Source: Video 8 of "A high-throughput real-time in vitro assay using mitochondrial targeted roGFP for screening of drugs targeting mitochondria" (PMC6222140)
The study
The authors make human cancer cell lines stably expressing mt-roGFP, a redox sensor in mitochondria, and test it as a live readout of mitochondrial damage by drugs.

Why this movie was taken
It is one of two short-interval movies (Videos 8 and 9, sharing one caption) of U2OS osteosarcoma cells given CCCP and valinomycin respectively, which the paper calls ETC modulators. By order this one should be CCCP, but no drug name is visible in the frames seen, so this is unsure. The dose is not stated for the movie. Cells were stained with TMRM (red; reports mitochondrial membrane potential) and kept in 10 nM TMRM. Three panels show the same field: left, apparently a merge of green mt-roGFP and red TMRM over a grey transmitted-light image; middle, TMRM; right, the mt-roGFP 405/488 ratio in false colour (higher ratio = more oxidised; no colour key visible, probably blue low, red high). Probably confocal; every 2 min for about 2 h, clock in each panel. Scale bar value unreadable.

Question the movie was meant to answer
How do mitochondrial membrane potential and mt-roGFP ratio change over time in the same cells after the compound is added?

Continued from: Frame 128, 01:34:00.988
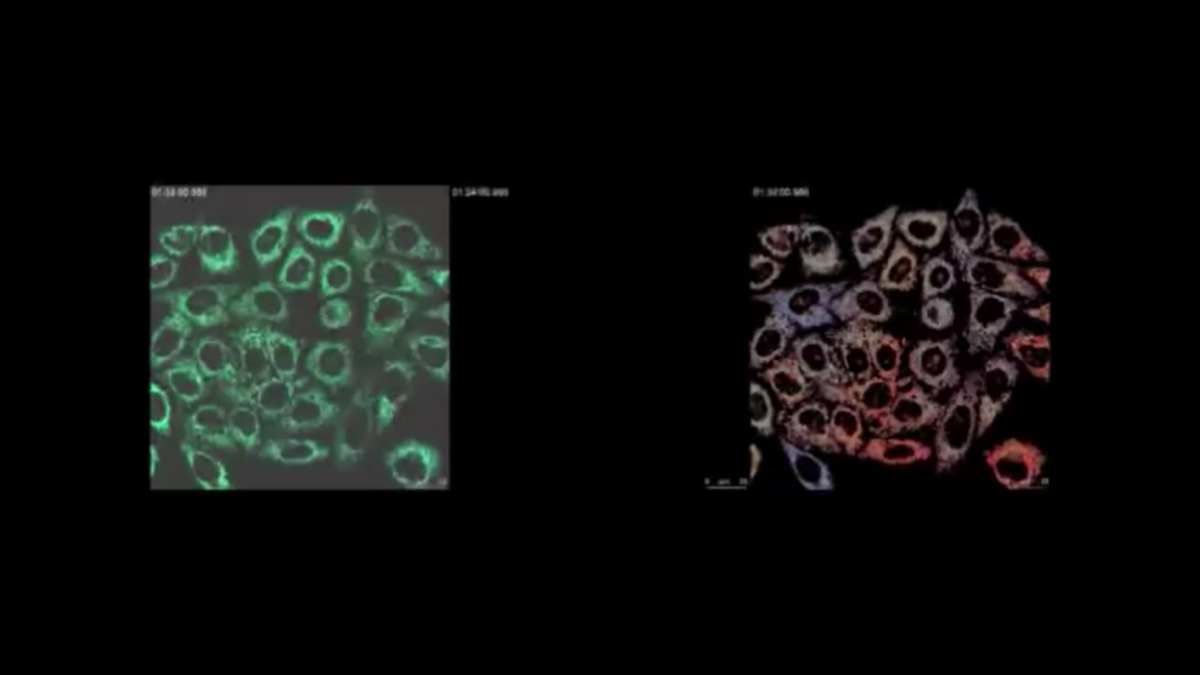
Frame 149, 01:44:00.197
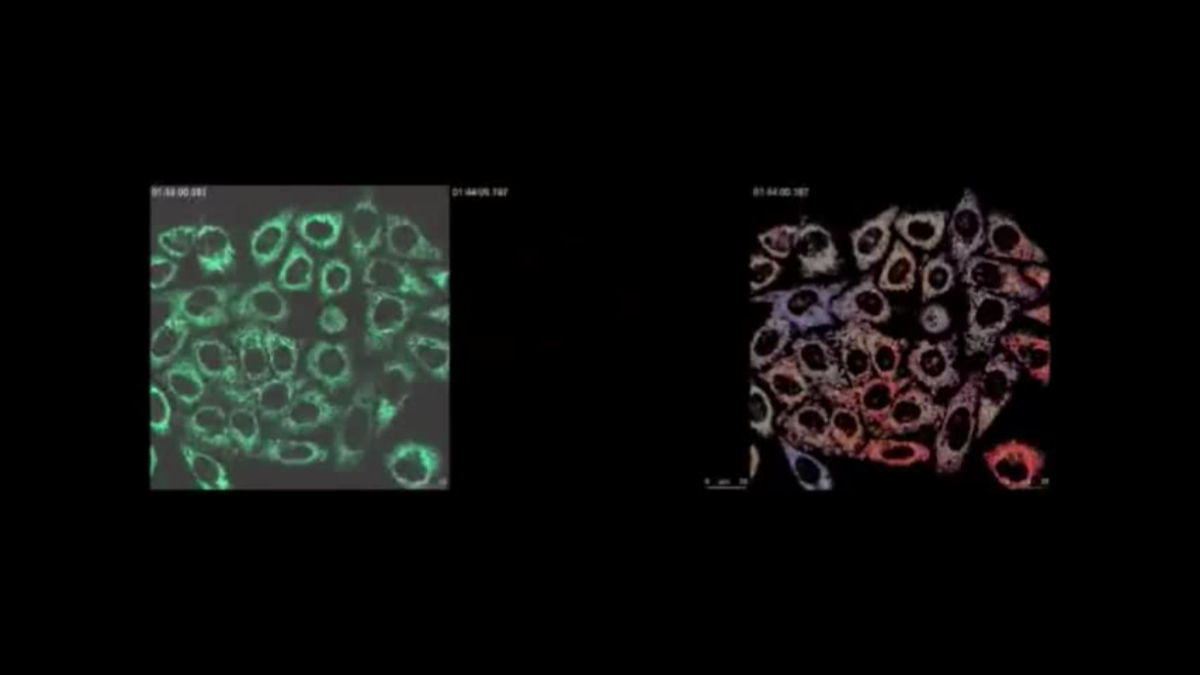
The rounded cell in the colony's upper interior stays contracted and compacts a little further, while its neighbours hold their shape. Its mt-roGFP now fills the cell more evenly, and the single dark nuclear area breaks into a few small dark spots. Mitochondria packing around or over the nucleus as the cell rises could produce this, as could nuclear fragmentation or vacuoles in a dying cell; nuclear envelope breakdown in mitosis is also possible. No metaphase plate, division or blebbing can be resolved, so its fate stays open. Its ratio remains intermediate, so rounding is not followed by a burst of matrix oxidation either.

The rest of the colony keeps its oxidised balance, with ratios essentially flat. Only the rounded edge cell, already the most oxidised, looks marginally higher; if real, its sensor was not yet saturated. The spindle-shaped and broad left cells remain the least oxidised, though far from their starting ratios, and TMRM does not recover. NADPH supply, peroxide load and the state each cell started from probably set these levels together.

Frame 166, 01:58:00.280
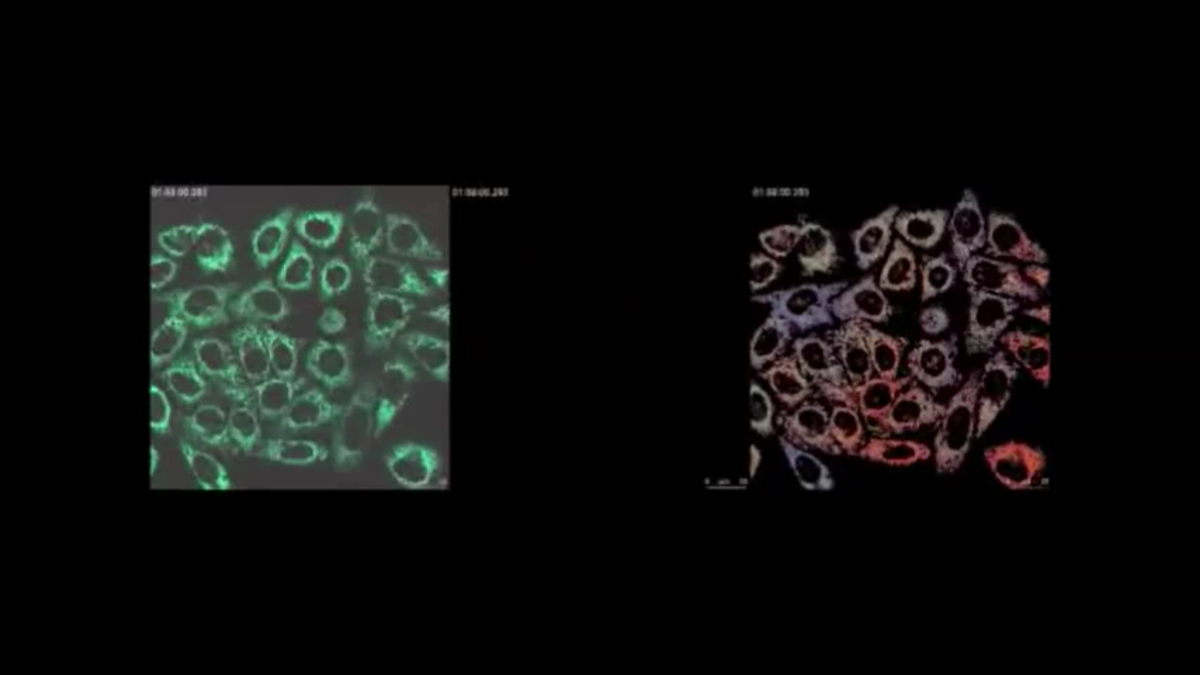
The colony holds its depolarised, oxidised state to the end of the movie, with no clear new event. TMRM stays at background, and mt-roGFP ratios shift no more than their flicker in most cells. The strongly oxidised cells stay so, while the spindle-shaped and broad left cells remain the least oxidised. The spread between cells is about as wide now as before the voltage fell, so the whole colony has shifted upward more or less together, and much of the difference between neighbours was there before depolarisation.

The contracted cell in the upper interior stays round, with small dark spots and an intermediate ratio. It neither respreads nor divides, but some 24 minutes is too short to rule out a mitotic delay, and death is not shown either. The edge cell with clumped mitochondria also stays as it was.

Nearly all the other cells stay spread and attached, probably because glycolysis supplies enough ATP. Overall, voltage collapses within minutes and matrix oxidation builds over tens of minutes to cell-specific levels, consistent with a gradual failure of NADPH-dependent glutathione reduction. Without an untreated control, light-driven oxidation could still contribute.

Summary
In these U2OS cells, the respiratory chain maintains a negative matrix voltage that holds TMRM, while NADPH keeps matrix glutathione, and so mt-roGFP, reduced. At clock 0–2 min most cells were energised and reduced. By 4 min perinuclear TMRM had dropped by roughly 60% across the colony, partly appearing over nuclei, and by 6 min it was nearly at background, where it stayed. The mt-roGFP ratio remained low in most cells at 6 min, rose in every followed cell by 12 min, and made most of its total shift by about 24 min. It then rose in ever smaller steps and was nearly flat from about 74 min to the end at 118 min, with only slight further change in laggards.

Losing the proton gradient probably weakened NADPH supply through NNT, so glutathione reduction gradually fell behind peroxide production. Cells ended at very different ratios, but the spread was already present at the start: a spindle-shaped cell and a broad left cell stayed the least oxidised although they rose about as much as many others. One edge cell gathered its mitochondria at the poles of its nucleus by 74 min, and one interior cell had rounded up by 94 min. Nearly all others stayed spread and attached, with perinuclear networks persisting.

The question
The movie clearly answers the time-course question for this field: membrane potential collapses first, and matrix oxidation follows within minutes and builds over tens of minutes in the same cells. TMRM is strong at 0 min and almost gone at 6 min, when the ratio is still mostly low. At 32 min many cells have intermediate or high ratios without TMRM recovery, and these largely persist at 94 and 118 min.

It answers only partly whether the compound caused this. Addition time, dose and identity are not shown, and there is no vehicle control for light-driven oxidation. The companion movie, Video 9, shows the same sequence, so it is not specific to one compound. In the camptothecin movie (Video 3) the ratio stayed low for at least 1.5 h of imaging while TMRM was held, which weakens the light explanation, but imaging was less frequent and its settings are unknown. Without fully oxidised and reduced calibration, the plateau could be redox balance or, in the highest cells, sensor saturation.

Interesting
1. Neighbours lose voltage together and then oxidise roughly in parallel, so their order mostly reflects where they started. The spread between cells is about the same before and after. Different resting NADPH supply or peroxide load could set it; the cause is a guess, and the display scale may not be linear. Calibrate each cell with DTT and peroxide, then manipulate NNT and IDH2 alongside a vehicle control.

2. The interior cell that rounds up is one of the two that began TMRM-rich with little mt-roGFP signal. Its ratio was only intermediate and did not change, so strong oxidation did not precede rounding. Three cells also round up in Video 9, the first by 24 min, so rounding recurs after depolarisation. It could be dying or entering mitosis. Confidence is high for rounding, low for any link to its initial state. Test with chromatin and caspase reporters, longer imaging and many cells.

3. The most oxidised cells lie toward the lower interior and one flank, and the least oxidised toward the opposite flank, already faintly at time zero. Video 9 shows cells on the same side of its field as the least oxidised. Shared lineage or local conditions could do this, but uneven illumination or detection is now a serious alternative. Test with a uniform dye or fixed sensor field, then spatial correlation across many colonies with lineage tracking.

